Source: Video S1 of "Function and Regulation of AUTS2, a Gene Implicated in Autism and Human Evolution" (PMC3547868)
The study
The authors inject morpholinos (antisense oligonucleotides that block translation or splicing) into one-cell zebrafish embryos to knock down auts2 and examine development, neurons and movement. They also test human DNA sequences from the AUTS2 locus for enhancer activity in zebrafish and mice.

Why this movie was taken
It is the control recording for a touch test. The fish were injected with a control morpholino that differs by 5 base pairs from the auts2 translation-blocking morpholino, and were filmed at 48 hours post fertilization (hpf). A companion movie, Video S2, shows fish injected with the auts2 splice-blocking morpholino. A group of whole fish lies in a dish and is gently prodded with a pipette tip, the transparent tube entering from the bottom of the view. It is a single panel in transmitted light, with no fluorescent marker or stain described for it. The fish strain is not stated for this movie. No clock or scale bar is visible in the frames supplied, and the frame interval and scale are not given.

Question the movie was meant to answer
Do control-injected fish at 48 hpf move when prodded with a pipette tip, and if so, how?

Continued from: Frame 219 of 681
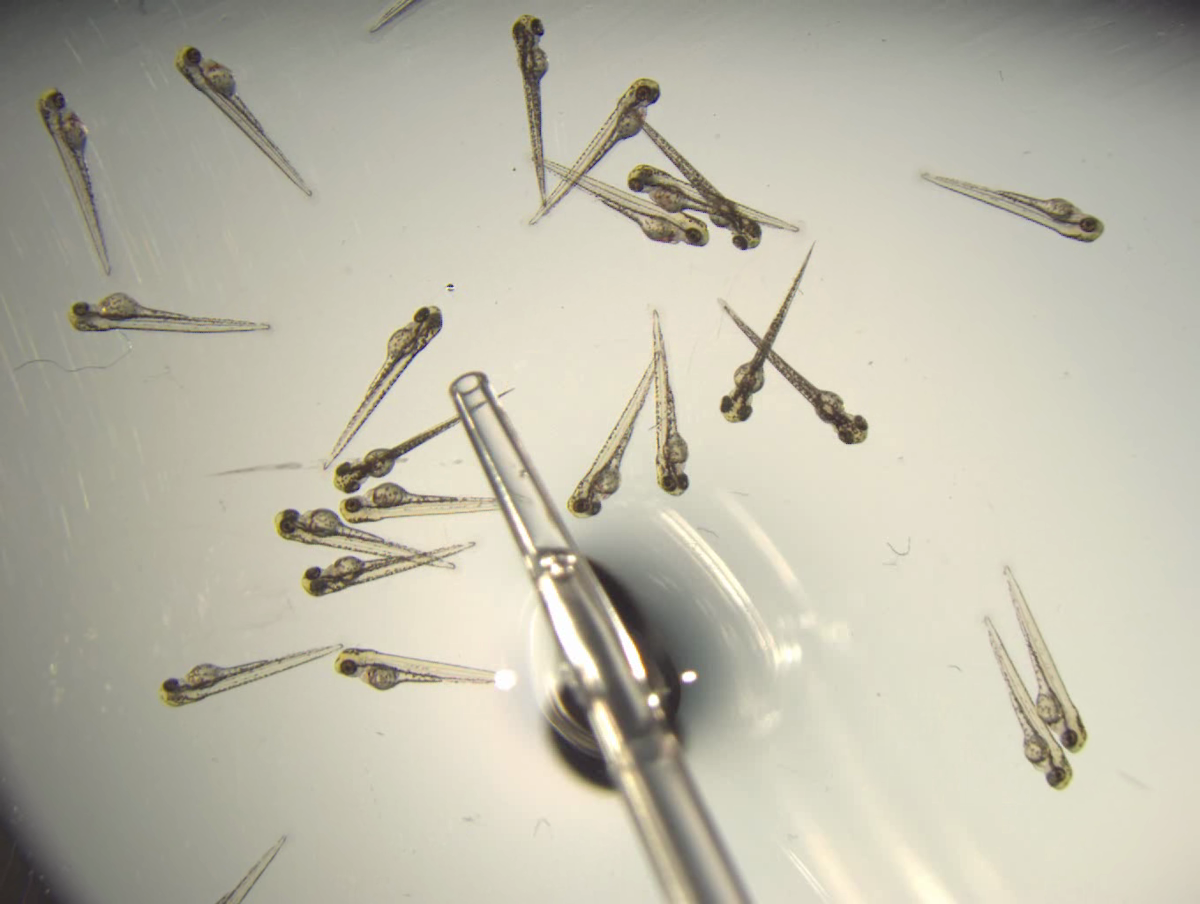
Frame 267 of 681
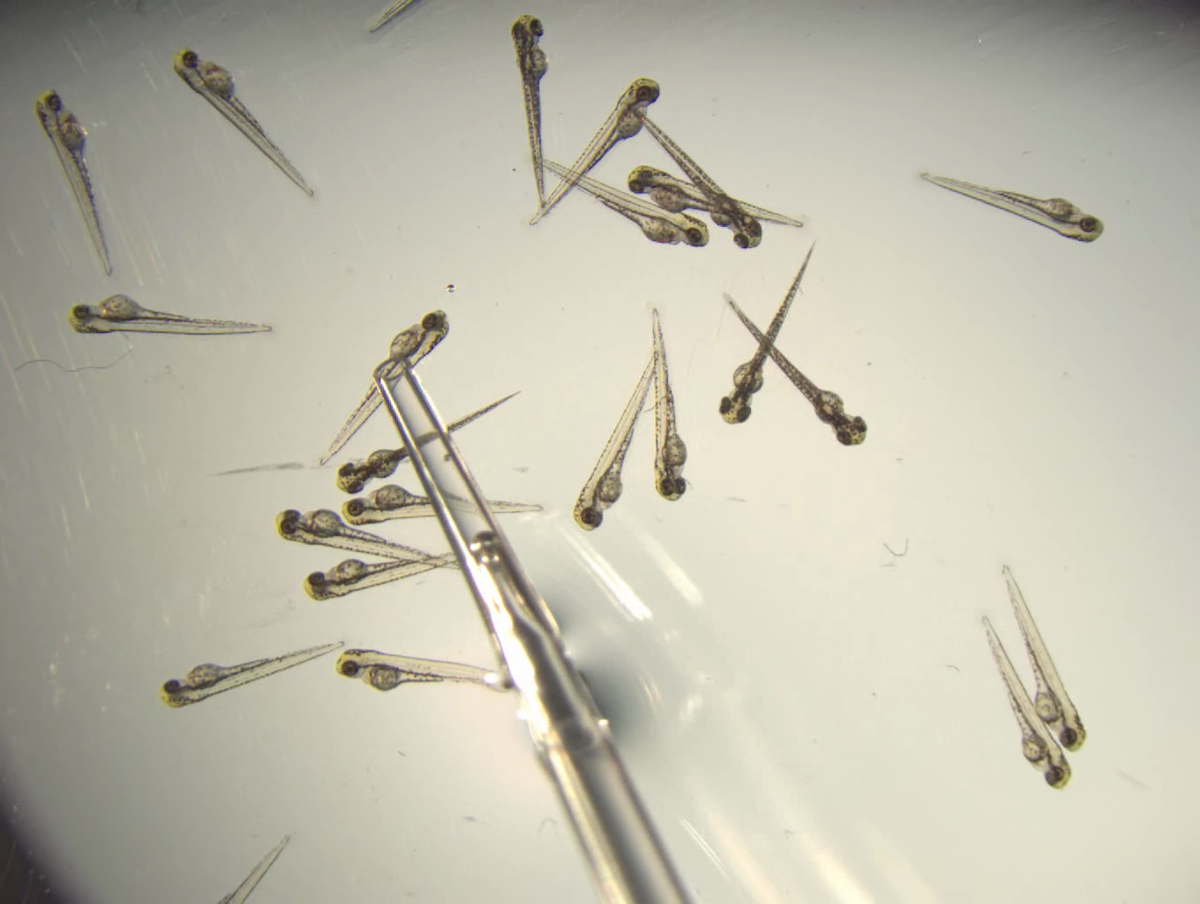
The fish stay at rest throughout this interval, although the pipette has now reached a new target and crosses several of its neighbours. The tip slides onto the fish just ahead of it and stops over the trunk close behind the yolk, where Rohon-Beard endings normally sense touch. This fish stays straight and sharply outlined and shifts only slightly, so its motor circuit has not produced a visible contraction. The tails lying beneath the shaft are also straight, and they show through the clear tube, which again fits a tube passing above the skin.

The nearer fish of the neighbouring pair drifts slightly headfirst without bending its tail, so moving water probably carries it rather than its own muscle. The first prodded fish was likewise overlapped for a while before it fled, so silence here does not yet show a failed response. Sensory drive is probably still below the escape threshold.

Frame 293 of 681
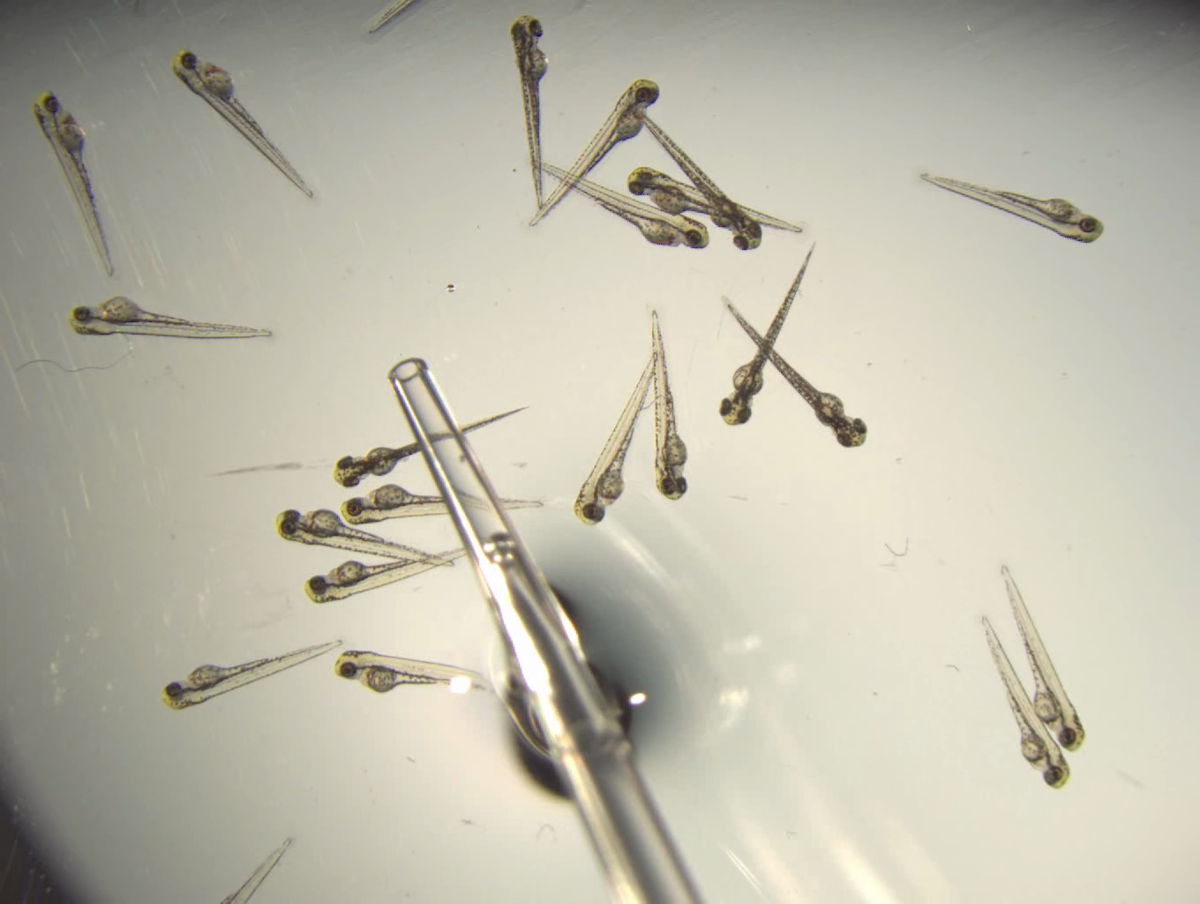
The fish under the pipette tip has now escaped, the clearest single-fish response to prodding so far. It stays straight for a while beneath the tip, then its body blurs and its tail bends strongly as it darts headfirst away. It covers well over a body length, passes between two resting fish with its tail still curved, and leaves the view. This sustained swimming fits known trunk-touch circuitry: Rohon-Beard input recruiting a spinal swimming rhythm.

The delay after overlap supports the earlier reading that overlap alone is not contact. Zebrafish escapes normally start within milliseconds of an effective stimulus, so a small downward press probably triggered this one. The tube's crossing of the water surface changes around onset, which fits a change in height.

Neighbours under the shaft stay straight, apart from small passive shifts, and so do the two fish the swimmer passes. The effective stimulus was therefore local, and this escape did not spread as the first one did.

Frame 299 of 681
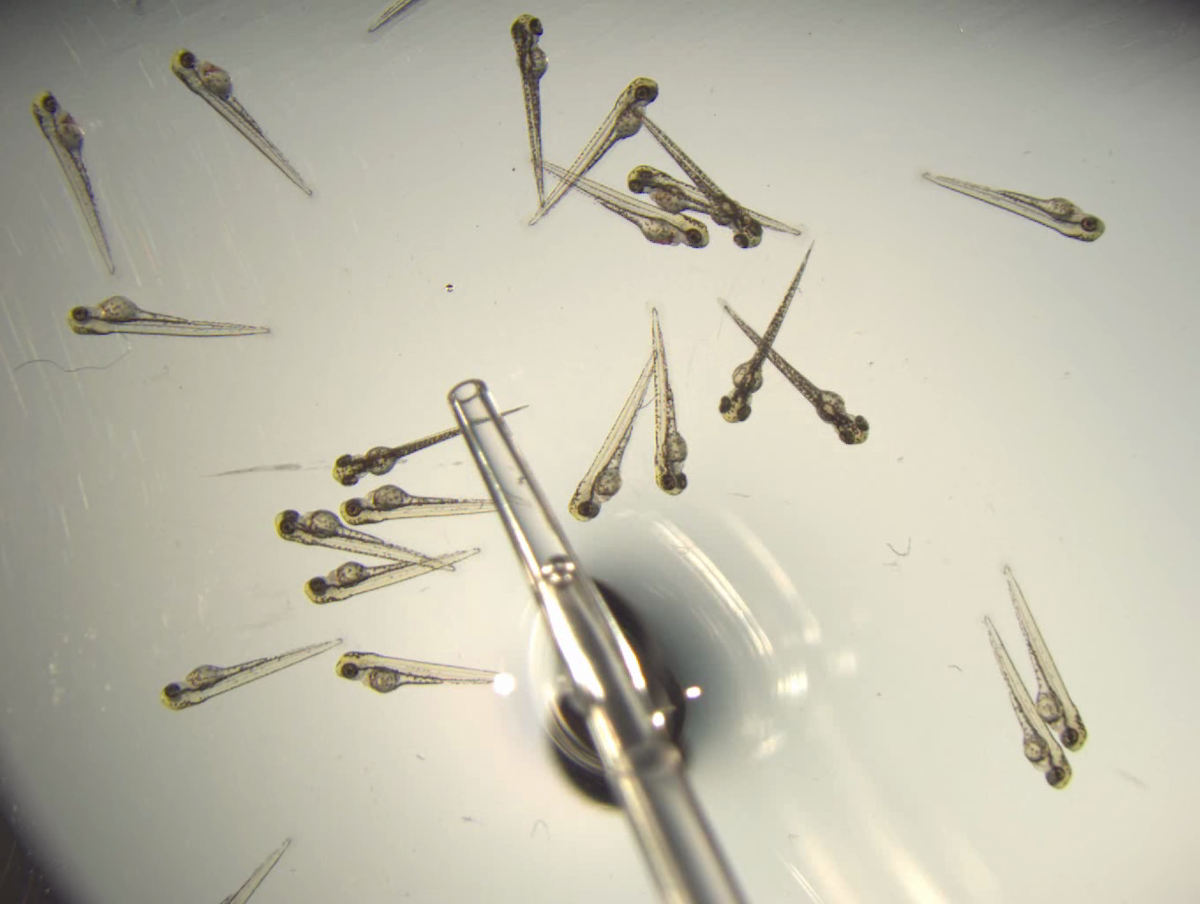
The fish all stay at rest as the tube slides sideways off the neighbours of the one that just escaped, so neither the sweep nor the recent departure recruits another swim circuit. The tube uncovers part of one fish's trunk and the tail tips of two others, and each reappears straight and sharply outlined, without the bend that a contracting flank would produce. The tails were not dragged along with the tube, which again fits glass passing above the skin and leaving the Rohon-Beard endings little stimulated.

The nearer fish of the pair ahead of the tube shifts and pivots very slightly with its body straight, probably carried by water the moving tube stirs. This flow evidently does not trigger an escape here, although at this age the lateral line and inner ear can probably already sense some water motion. The interval is short, so it says little about whether these fish are less responsive after their earlier swimming.

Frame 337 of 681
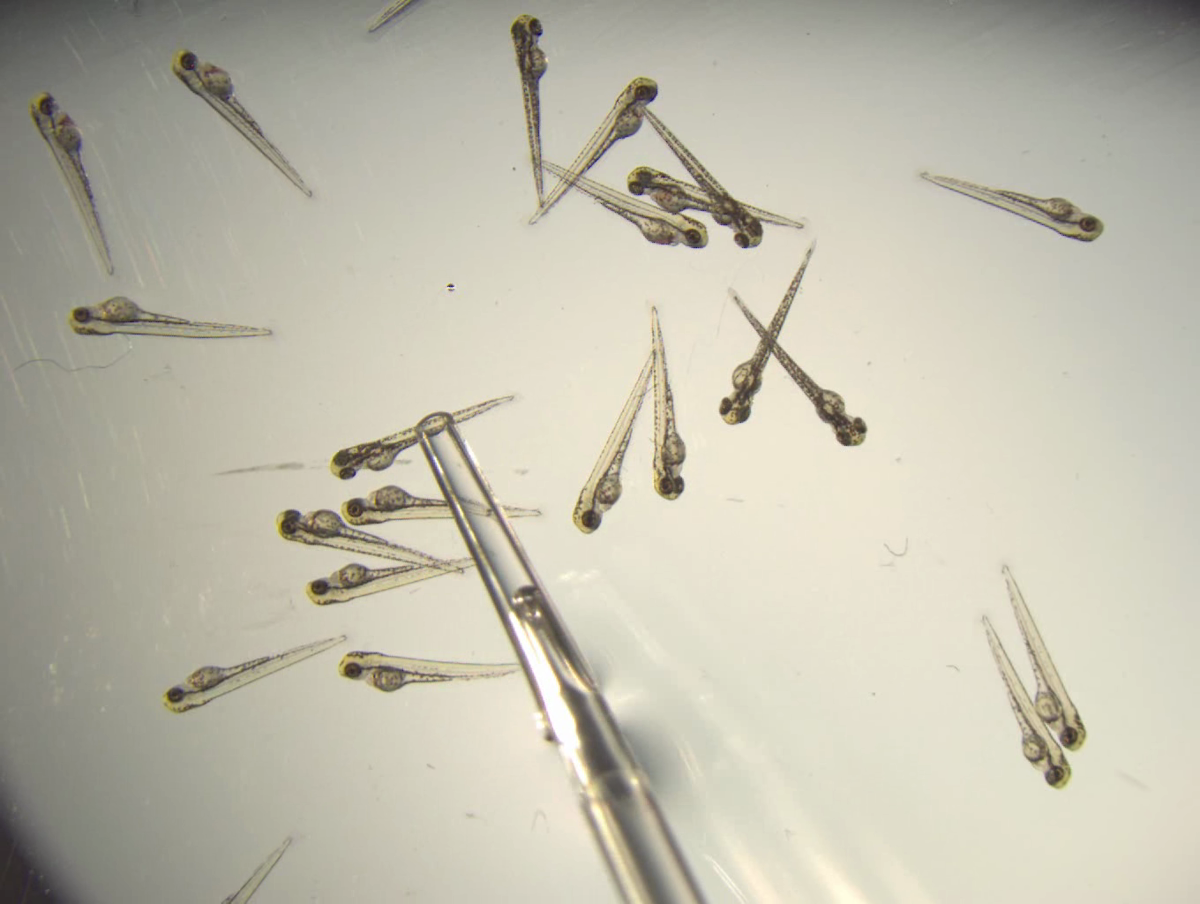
The tube now appears to push a fish bodily, yet that fish's escape circuit stays silent. As the tip slides over the trunk behind the yolk of the uppermost fish in the group, the fish begins to roll about its long axis: its dark, narrow back gives way to an oblique view, with the yolk moved to the other side, the tail fin partly broadened and dorsal pigment still visible. Its body stays straight and sharp and its tail end shifts a little with the tube, so the roll is probably passive, from direct contact or displaced water. Without an inflated swim bladder, such fish tip over easily.

The tube's shadow at the water surface shrinks meanwhile, suggesting a change in height, as around the previous escape. Rohon-Beard endings may therefore be receiving some force, and the vestibular system a tilt, but not enough to evoke visible swimming yet. Neighbours, including those under the shaft, only shift or pivot slightly without bending.

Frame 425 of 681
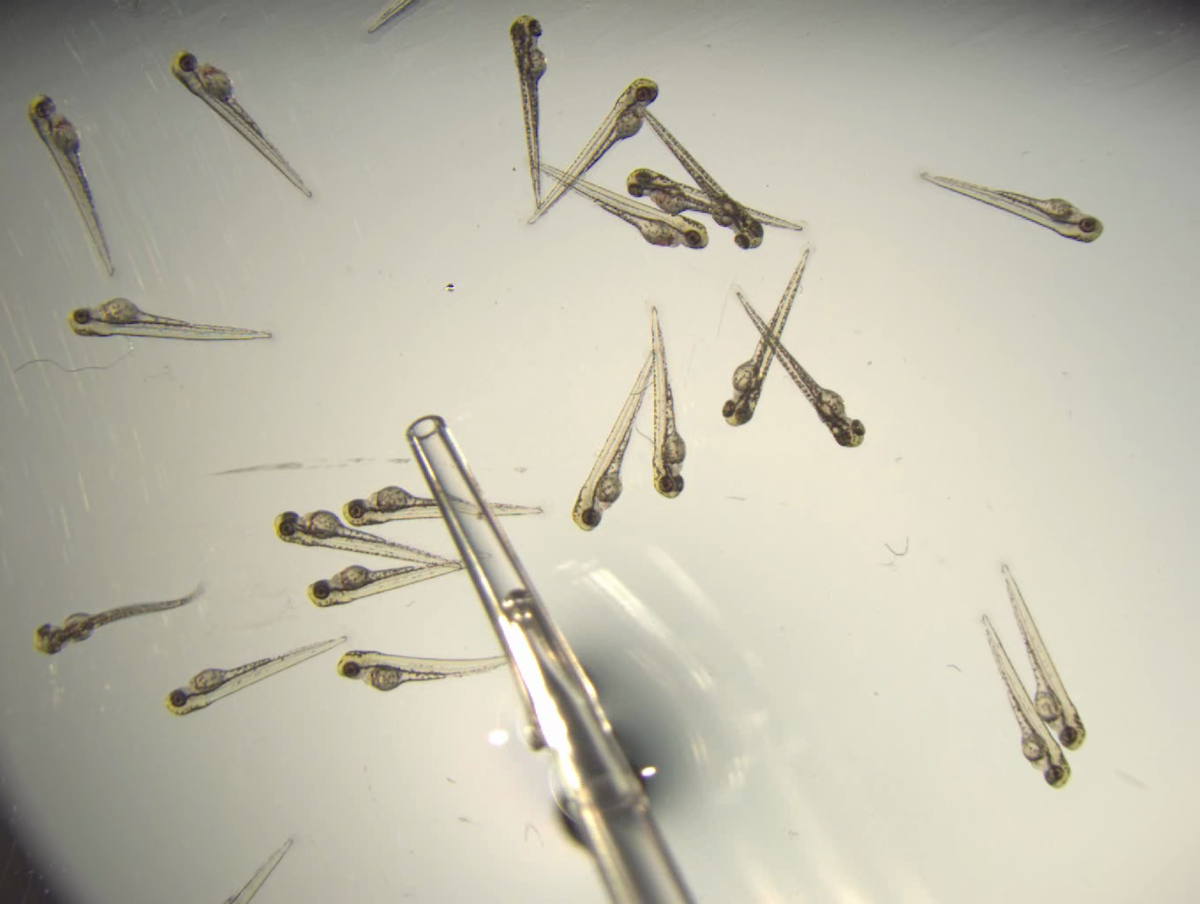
The fish that rolled under the tip has now escaped, the second clear single-fish response to prodding, so its earlier silence was not a failure of its touch circuit. It stays straight, and rolls further until its flank faces up, while the tip slides forward to the yolk and the tube's shadow at the water surface grows and then shrinks, which suggests a change in height. It then blurs and swims headfirst past its neighbours, covering nearly two body lengths while holding almost its resting heading. Since the flank already tolerated overlap and rolling, a firmer press near the yolk probably carried its sensory endings past the escape threshold.

The swimmer's body has since flattened into a shallow curve, but its tail tip is still blurred, so the bout is not finished; one posture within a beat cannot show whether it is weakening. It now shows its back and both eyes, having righted itself during swimming, as an earlier swimmer did.

Neighbours beneath the shaft and beside the swimmer's path stay straight, so the effective stimulus was again local.

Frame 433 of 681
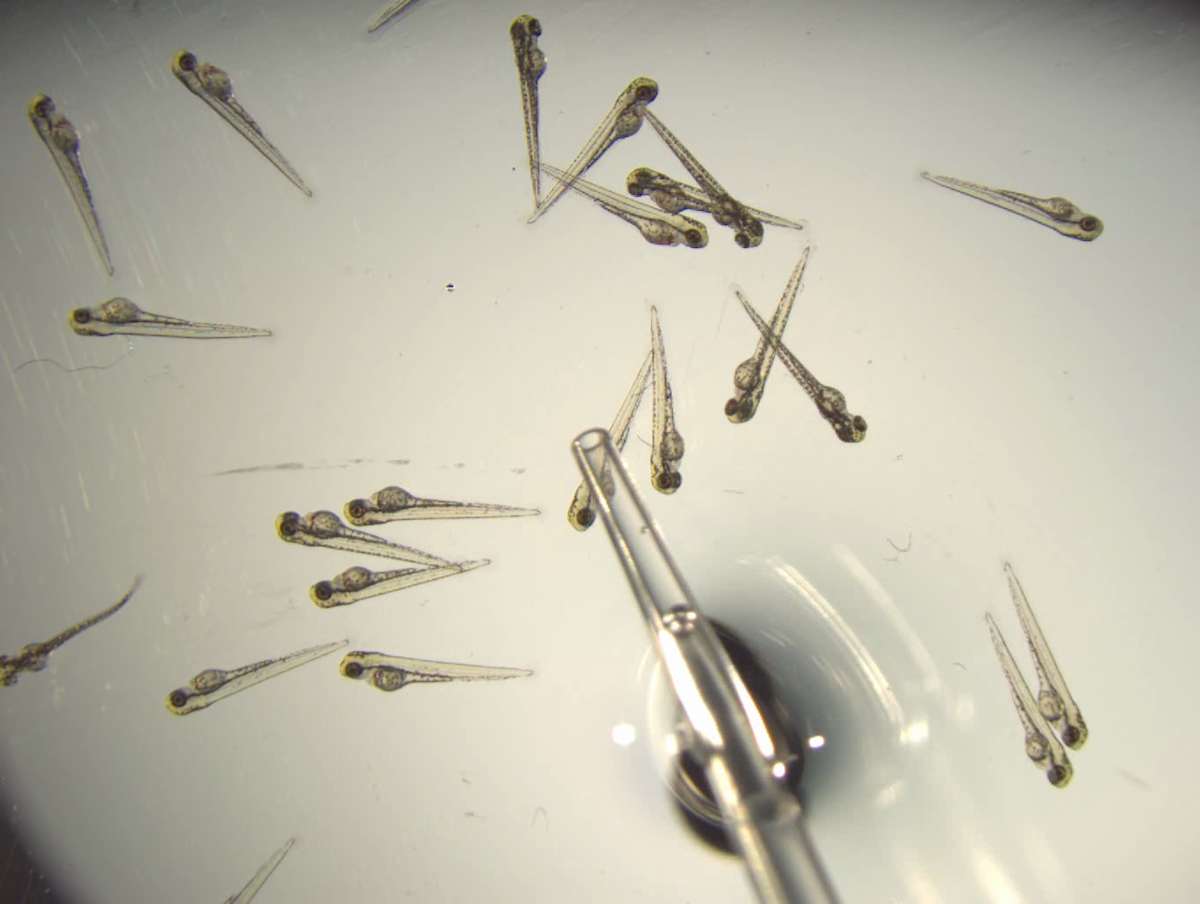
The escaping fish is still driving its flanks by turns: its tail tip curves one way, then the whole tail arcs strongly the other way, then the first curvature returns, all as the fish advances headfirst until its snout reaches the edge of view. Commissural inhibition in the spinal cord probably keeps one side silent while the other contracts. The shallow curve seen before was probably just the passage between opposite bends.

The tube leaves the group, and the tails it uncovers are straight and sharp, so neither its sweep nor its departure recruits the neighbours. It then crosses the head of the nearer fish of the next pair, and its tip settles over the yolk and front of the trunk. That fish shifts very slightly without bending. As both earlier single-fish escapes followed a period of overlap, this stillness probably means the skin endings have not yet been pressed hard enough.

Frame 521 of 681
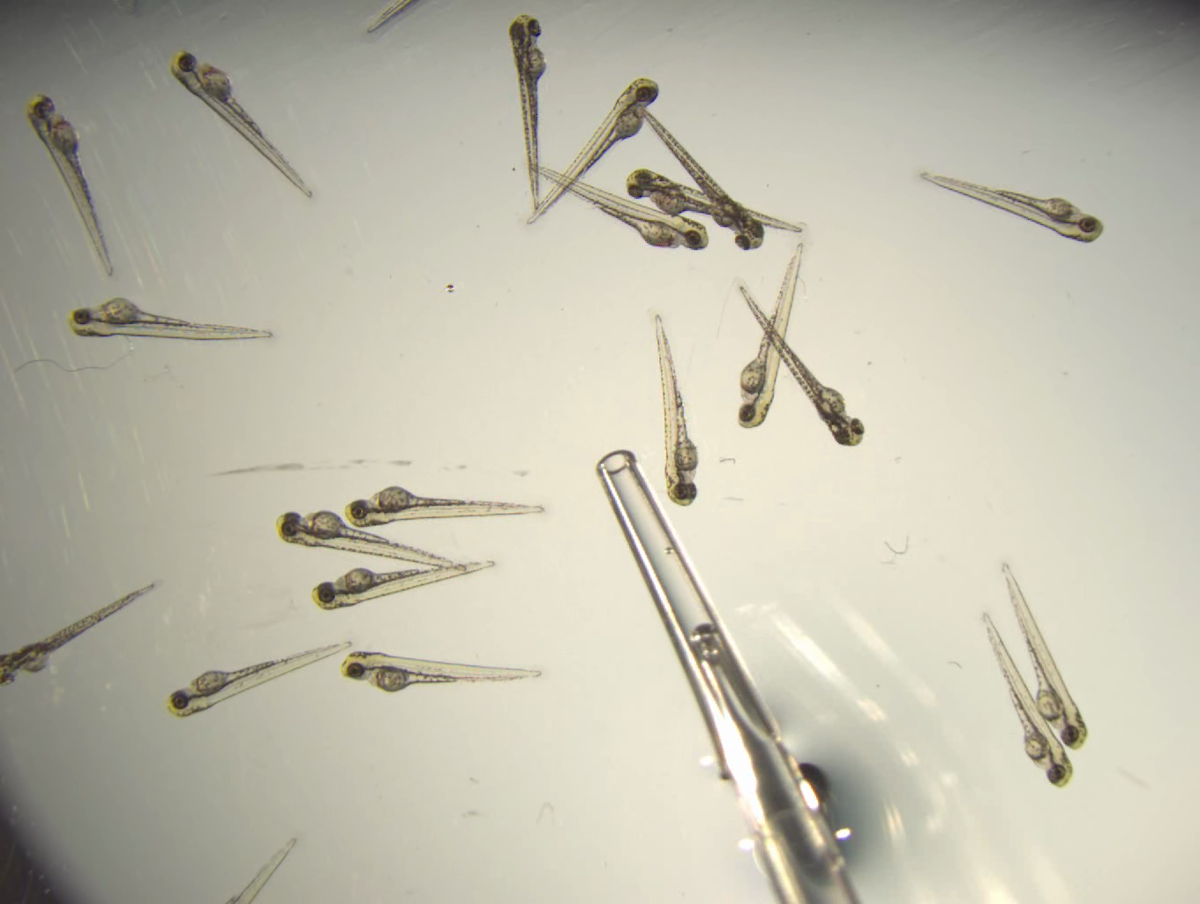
The fish under the tip now escapes, the third clear single-fish response to prodding, and it nearly reverses its heading. It stays straight while the tip crosses onto its partner and returns to settle near its yolk, and the tube's shadow at the water surface shrinks meanwhile, so a firmer press again probably set it off. It is next seen about a body length away, blurred and gently curved, already turned by about 130 degrees from its resting direction. One image later its head is more than two and a half body lengths from where it rested, the trunk now curved toward the opposite flank, the tail tip hooked and the turn grown to about 160 degrees; then it has left the view. The reversed curve fits swimming beats following the turn. Stimulation toward the front of the body evokes larger turns in zebrafish larvae than stimulation behind [PMC4904276], probably through Mauthner cells and their hindbrain relatives. The initial bend itself is not visible here.

The previous escaper straightens early and stays at the edge of view, so its bout ended there. The partner remains straight although the tip overlapped its head and yolk. A fish in the next pair rolls without bending, probably tipped passively by stirred water.

